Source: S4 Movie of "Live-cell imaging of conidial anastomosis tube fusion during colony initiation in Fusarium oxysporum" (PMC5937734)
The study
The authors grow microconidia (small asexual spores) of the plant-pathogenic fungus Fusarium oxysporum f. sp. lycopersici in liquid medium in glass-bottomed slide chambers. They film germination and the formation of germ tubes and of conidial anastomosis tubes (CATs, cell protrusions through which germlings can fuse), and test how culture conditions affect them.

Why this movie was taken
It is part of the work on how spores and germlings interact with the borosilicate glass. Wild-type strain 4287 (the strain used unless stated otherwise) was incubated for 12 h at 25°C in 1% potato dextrose broth with 25 mM NaNO3. Water droplets were added from a 200 µl pipette during imaging; the exact moment is not stated. Single-panel, unlabelled transmitted-light view (brightfield or DIC, not specified), with no fluorescent marker. One image per second for about 60 s, with a clock in seconds at top left; the last usable frame reads 52 sec. Scale bar 10 µm. The first frame is much darker than the last.

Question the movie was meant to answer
What happens to the position of the microconidial germlings on the glass when water is dropped onto them?

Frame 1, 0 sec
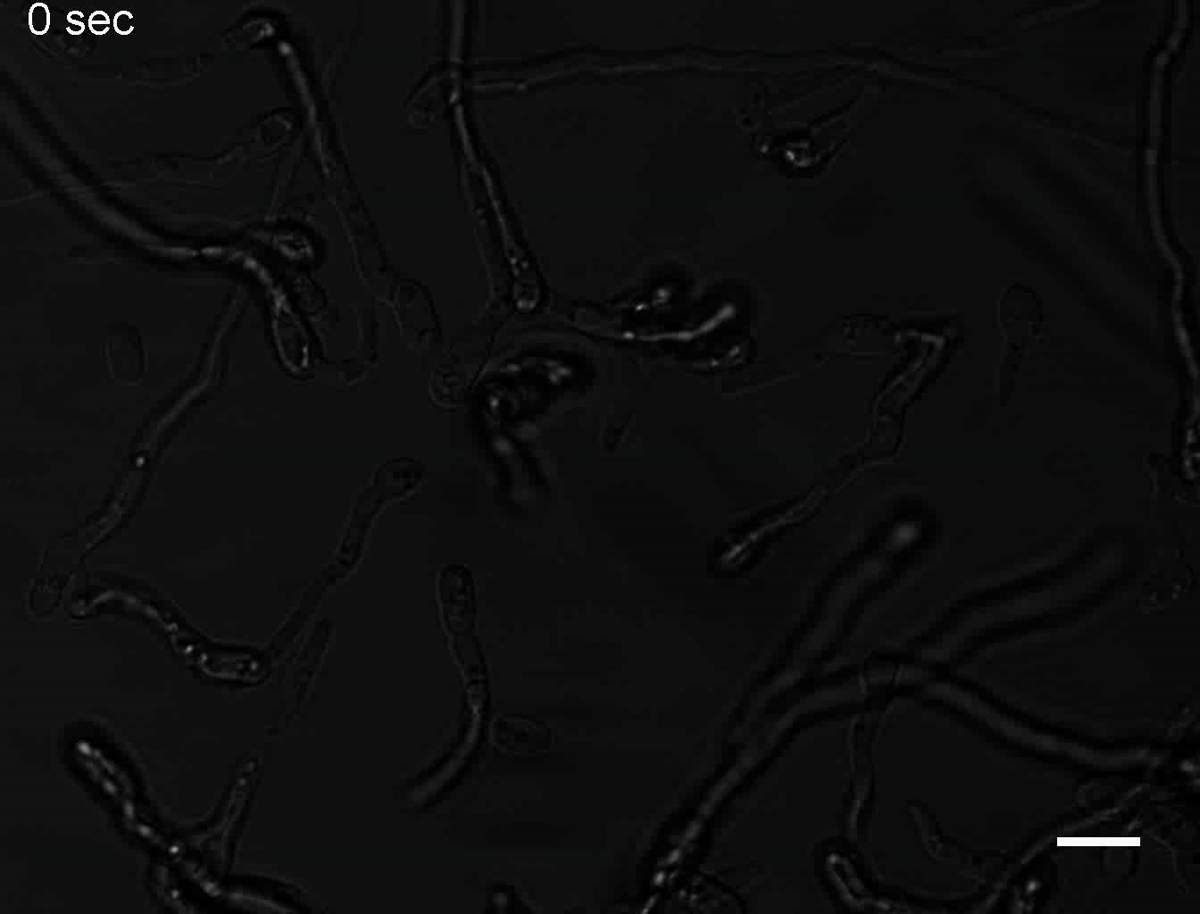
Microconidia of *Fusarium oxysporum* are building a young colony on glass. Each spore swells, breaks symmetry and sends out a germ tube that extends at its tip, fed by secretory vesicles that add membrane and wall material. Germlings can also form CATs, usually thinner and shorter than germ tubes, which home toward one another and fuse, joining separate cells into one network. Homing and fusion are easier if the partners stay put, so attachment matters; in other fungi, secreted glycoprotein-rich glue holds spores and germlings to surfaces. The falling water will test that hold by adding shear, and will also dilute the medium.

After 12 h the population is mixed: a few oval spores show no tube, some have a short one, and others have grown into hyphae tens of micrometres long, with refractile granules or small vacuoles inside. Several germlings lie sharply focused along their length, probably flat against the glass, while thicker-looking, blurred hyphae rise out of the focal plane into the liquid, where flow should catch them more easily. In the close-up, germlings meet end to end or cross, but contact alone cannot show fusion. A single frame cannot show adhesion either; these positions are the baseline for the test.

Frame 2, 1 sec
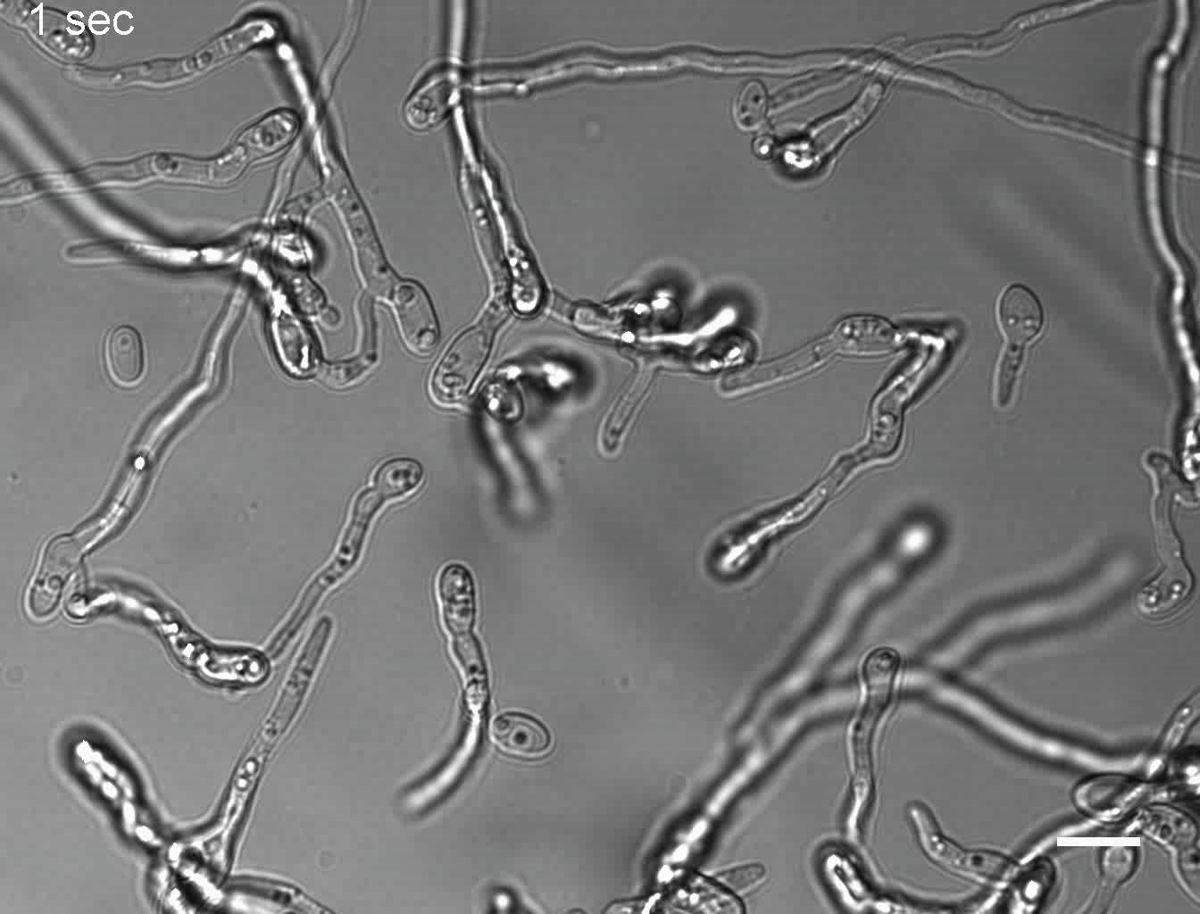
The germlings have held their positions over this second. The ungerminated spore, the flat germ tubes and even the raised, out-of-focus hyphae keep the same places and bends, so there is no sign of flow strong enough to shift them. This doesn't yet show adhesion, because a droplet may not have landed. Tip growth would add only a tiny fraction of a micrometre in a second, so any obvious displacement later would have to be mechanical. The jump in brightness comes from the illumination, not the cells.

The better light shows the cells' internal organisation. Many spores and tubes contain round vacuole-like bodies and refractile granules, possibly lipid stores, and faint lines cross some tubes, probably septa dividing them into compartments. One germling's narrow tube reaches the rounded end of its neighbour, while another tapered tube passes close by. The first could be a CAT contact, but no open pore or shared cytoplasm is visible.

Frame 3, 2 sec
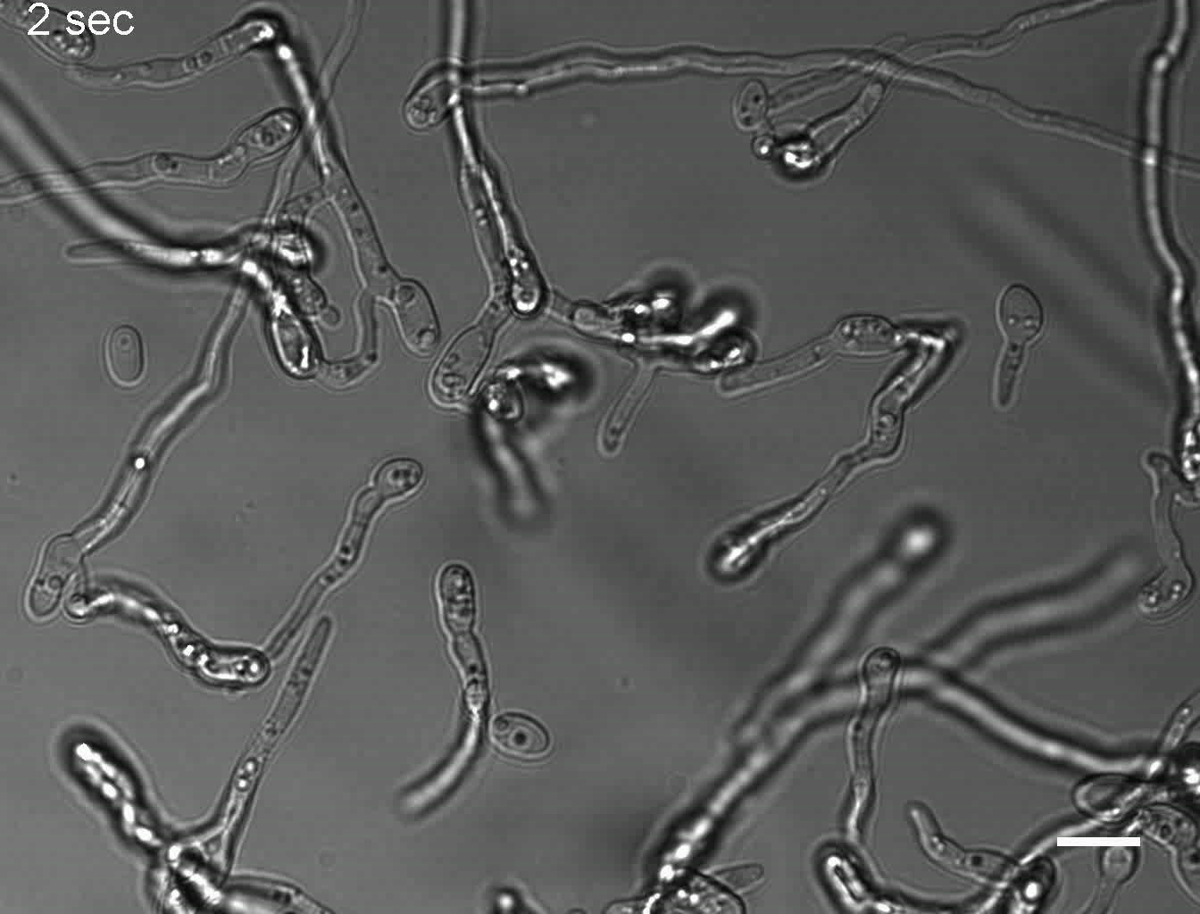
The germlings near the glass again stay put. The ungerminated spore, the short-tubed spore and the tapered tube passing its neighbour keep their places, and the possible CAT contact keeps its geometry, with vacuoles and granules in the same order inside.

The raised hyphae barely respond either. The free end of the branched hypha shifts by only about 0.2 µm, too little to call a response to flow. The most blurred hypha, near the short-tubed spore, becomes more distinct but keeps its place and direction. Free hyphal ends, held only at their base or not at all, should move first in weak flow, so the liquid is probably still quiet. The change in that blurred outline fits the dimmer light, because a change in illumination alters out-of-focus cells most. The dimming could come from the pipette or a disturbed liquid surface above the cells; it does not show that a droplet has landed, so adhesion remains untested.

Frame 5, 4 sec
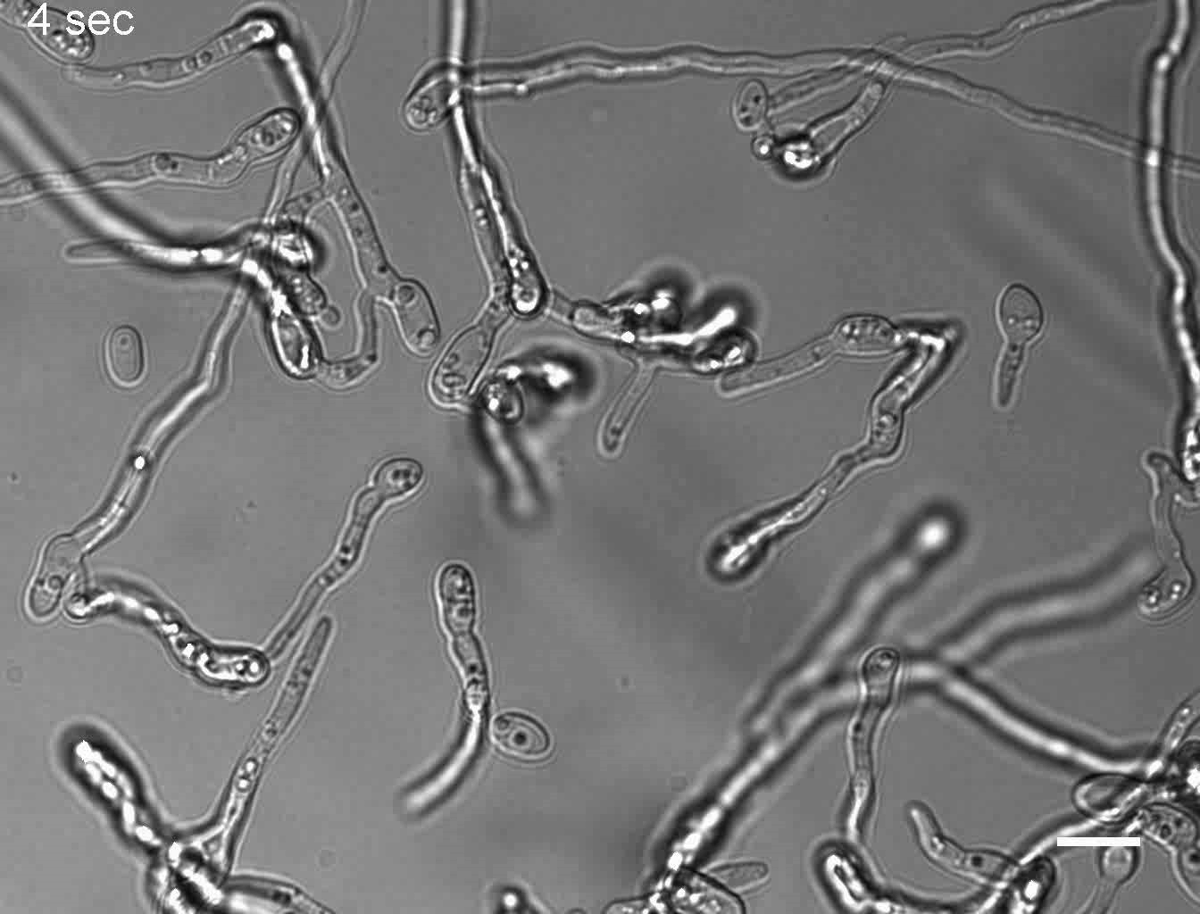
The raised branched hypha is now drifting with the liquid, while the germlings on the glass stay fixed. Between 2 and 4 sec its free tip shifts sideways and outward by about 1.7 µm, slightly in the first second and more in the next. A growing tip would advance only a few hundredths of a micrometre in that time, and both branches move in the same general direction, so this is passive drag. The thick, granule-filled trunk at its lower end slides by a similar distance, whereas the place where the hypha enters the cluster at the field's edge does not move. The hypha is therefore probably held at that one end, with its trunk loose. The steady direction, continuing while the light changes, argues against a lighting artefact.

The round-ended germling beneath this hypha keeps its place as the branch slides past, so the two overlap at different heights and are probably not joined. Flow slows to nearly zero at a solid surface, which favours cells lying flat, so their stillness fits adhesion but does not prove it. The movement is gentle and could be an early droplet disturbance or slow convection.

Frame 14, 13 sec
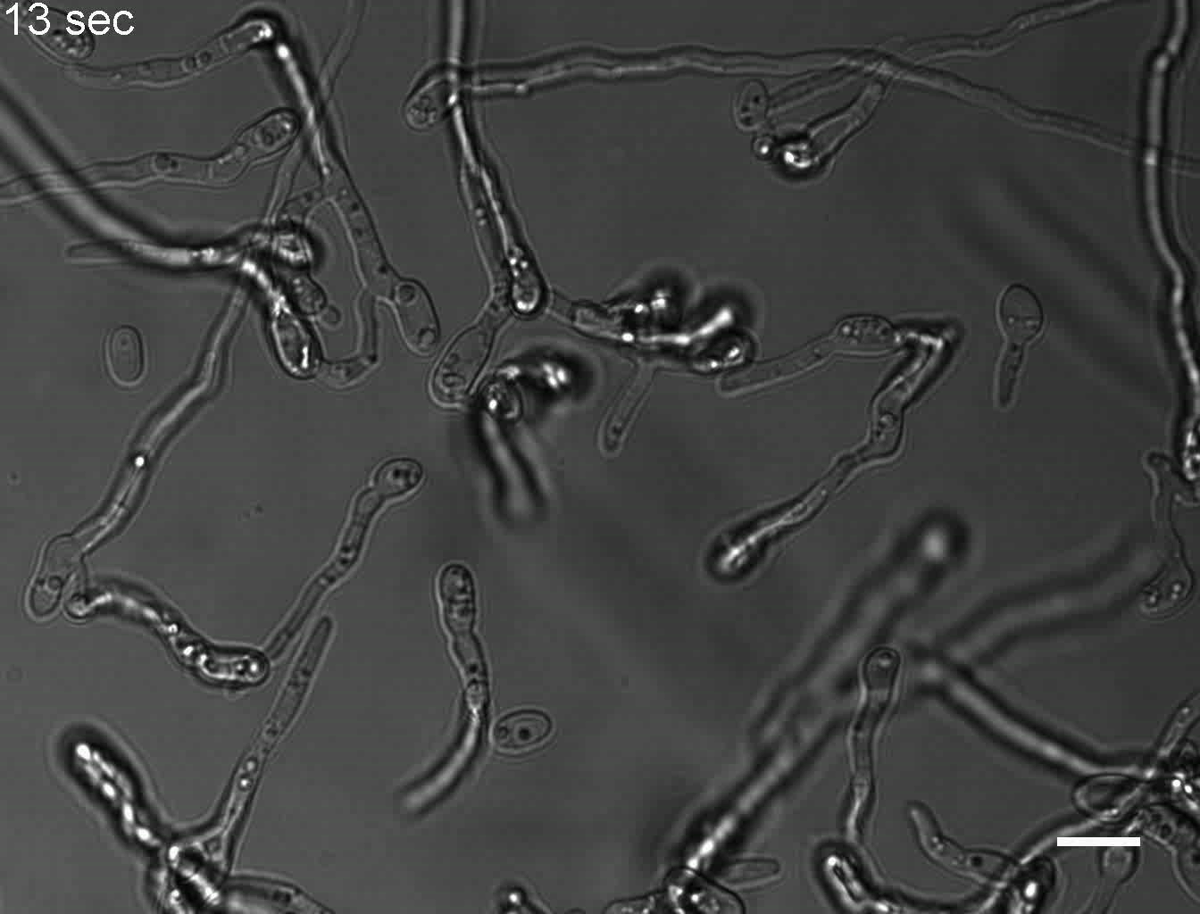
The raised branched hypha has been pushed into a new position without being carried away. Its free tip reaches about 3.5 µm from its starting place by 7 to 8 sec and then stays within about half a micrometre of there. The granule-filled trunk slides by about 3.5 µm too and does not return, so this is a lasting displacement with no clear elastic recovery. Only the end that enters the cluster at the field's edge holds still, to within about 0.3 µm. The hypha is probably tethered there and pivots about that end, stopping when the weak flow fades. It also blurs further while its neighbours on the glass stay sharp, so it is probably tilting away from the focal plane.

The ungerminated spore beside the curved germling turns by roughly 35 to 40°, in small steps, yet its centre moves only about 0.6 µm. Turning on the spot suggests loose attachment, perhaps a small contact point, with weak flow or Brownian motion driving it. The flat germlings do not move, as expected if longer contact with the glass holds them better. The renewed dimming may be the pipette or liquid surface; no strong flow is visible yet.

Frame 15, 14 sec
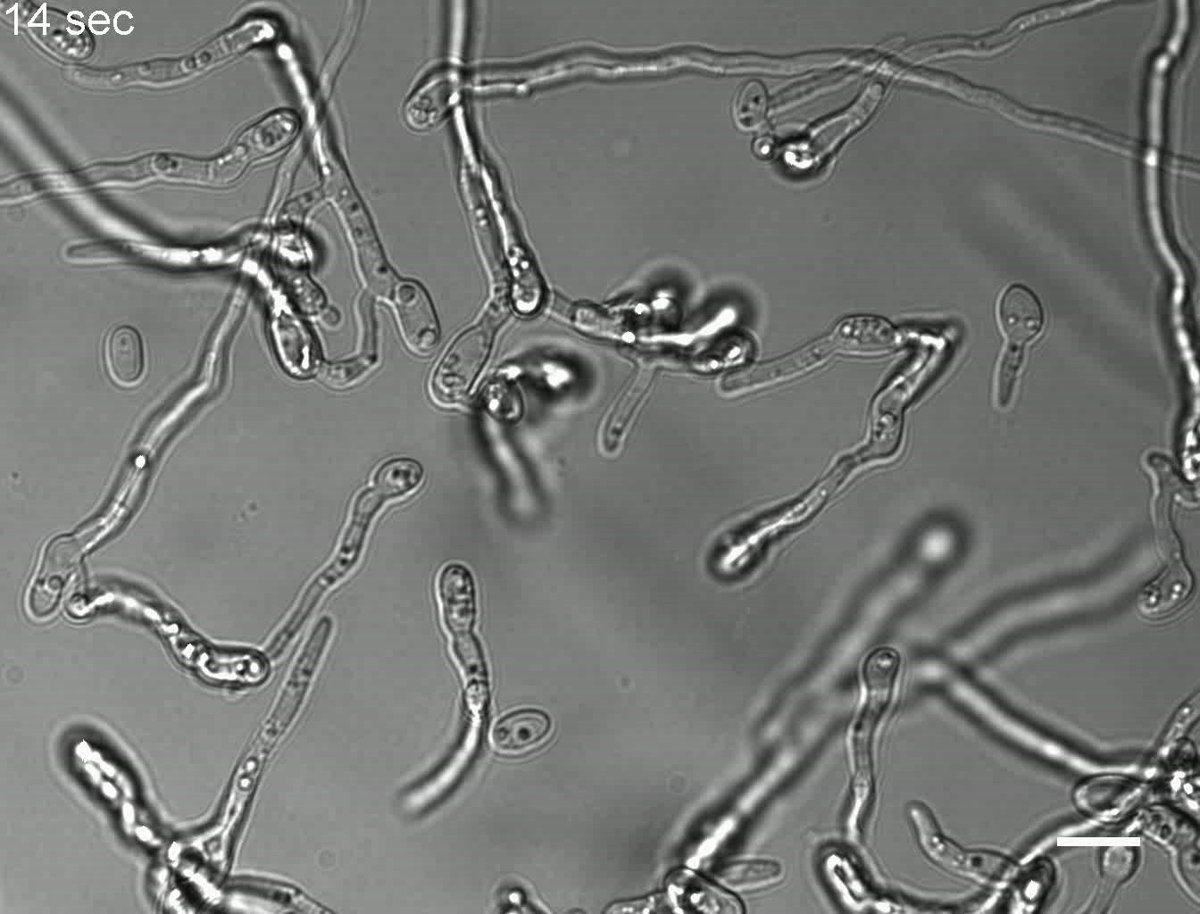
The germlings on the glass hold still through this second, and the raised hyphae barely move. The possible CAT contact keeps its geometry, with the narrow tube still ending at its neighbour's rounded tip and the tapered tube beside it, and their vacuoles and granules keep the same order. The branched hypha's free tip also stays close to where it was. Since that tip drifted earlier in weak flow, its near-stillness suggests that the liquid is quiet now and that no strong droplet flow is reaching this field.

The spore beside the curved germling keeps its new orientation, so its turning has paused, which fits intermittent nudges on a loosely held cell better than steady rotation.

The light recovers without moving the cells, so the dimming was optical. A pipette passing overhead or a shifting liquid surface could explain it, but neither shows that a droplet has landed. Adhesion still awaits a real challenge.

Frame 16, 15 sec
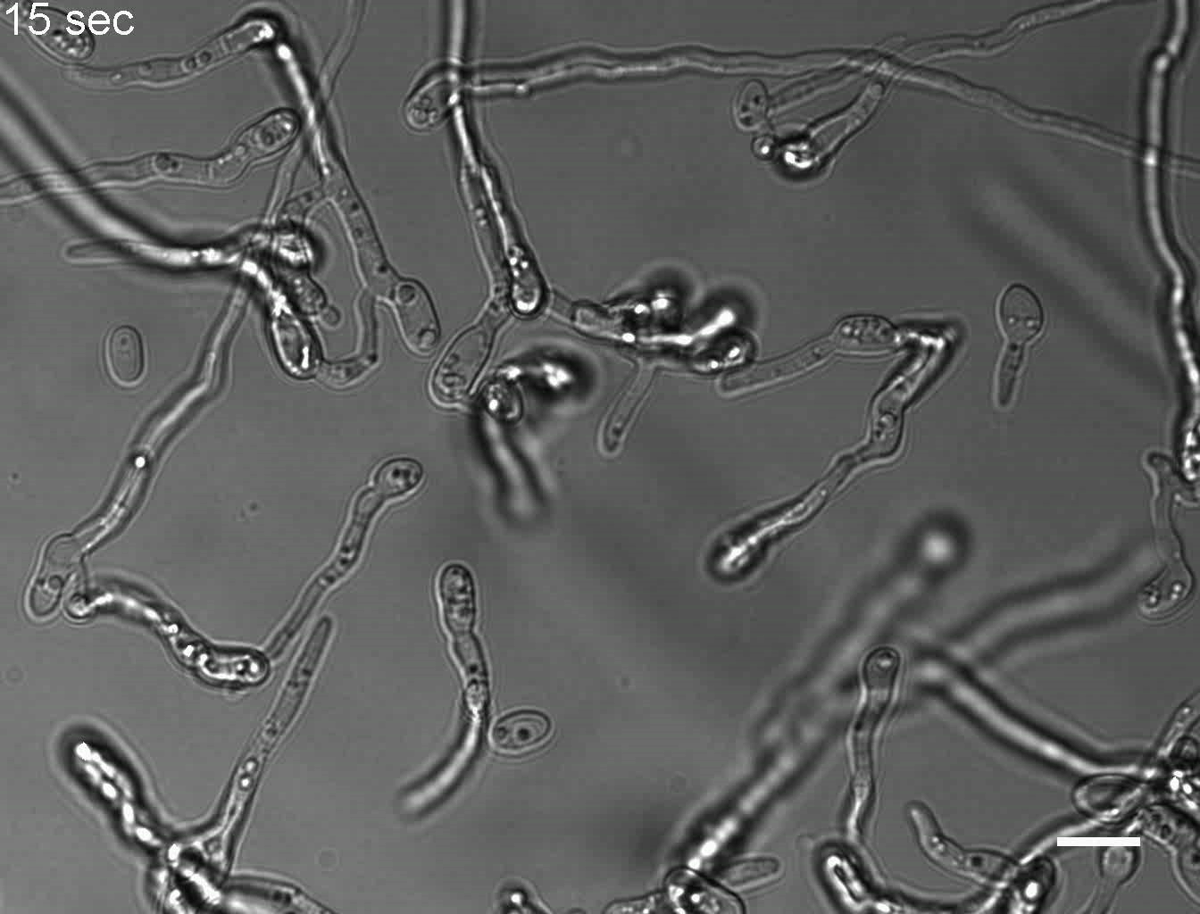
The germlings on the glass again hold their places, and the raised hyphae stay almost still, so no droplet-driven flow is evident here yet. The branched hypha's free tip keeps its position to within a fraction of a micrometre, and its side branch keeps its bend. The round-ended germling beneath it and the spore resting beside the curved germling are unchanged too. Because that free tip drifted in gentle flow earlier, its stillness says more about quiet liquid than about adhesion.

The one apparent exception is a hypha far above the focal plane, near the short-tubed spore, whose blurred outline looks darker. Its outline also changed when the light dimmed at 2 and 13 sec and was restored each time the light recovered, so the new dimming probably explains the change without any movement. The repeated dimming may come from the pipette or the liquid surface overhead; it is not a response by the cells.

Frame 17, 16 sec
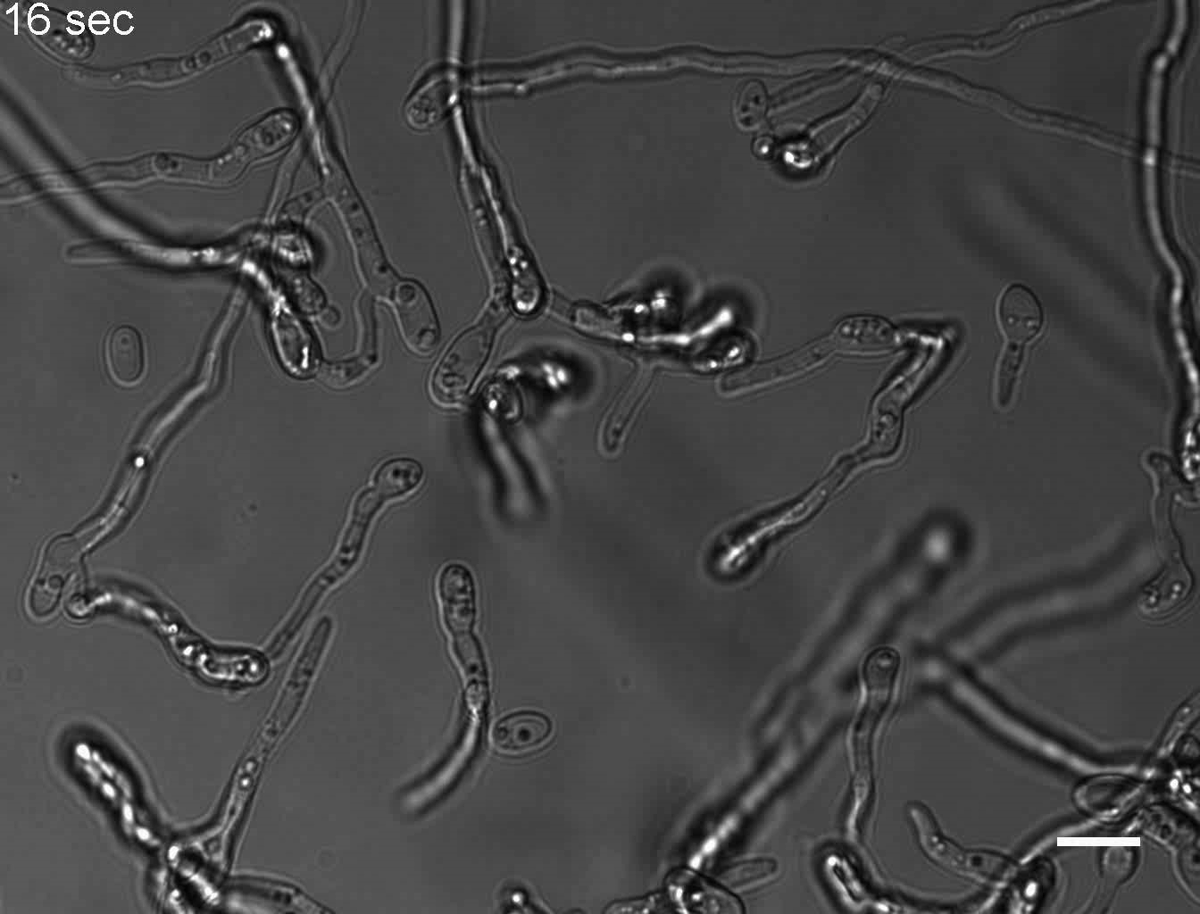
The germlings lying on the glass still hold their places through this second, so there is again no displacement to count as a test of adhesion. The possible CAT contact, the tapered tube beside it and the spore next to the curved germling are unchanged, and the branched hypha's free tip shows no clear movement.

The granules and vacuoles inside the tubes also stay put, including those on both sides of the possible CAT contact. In *Neurospora*, cytoplasm can stream through hyphae at up to 60 µm per second, but streaming is thought to be slow in most related fungi (PMC2694278). No such flow is visible here, and a second of stillness cannot rule out fusion, because a pore could be open without a pressure difference to drive cytoplasm through it.

The faint hypha high above the short-tubed spore changes its blurred outline again, its dark edges looking wider apart. It looked the same when the light was similarly dim at 13 sec and recovered by 14 sec, so this is probably the light rather than movement.

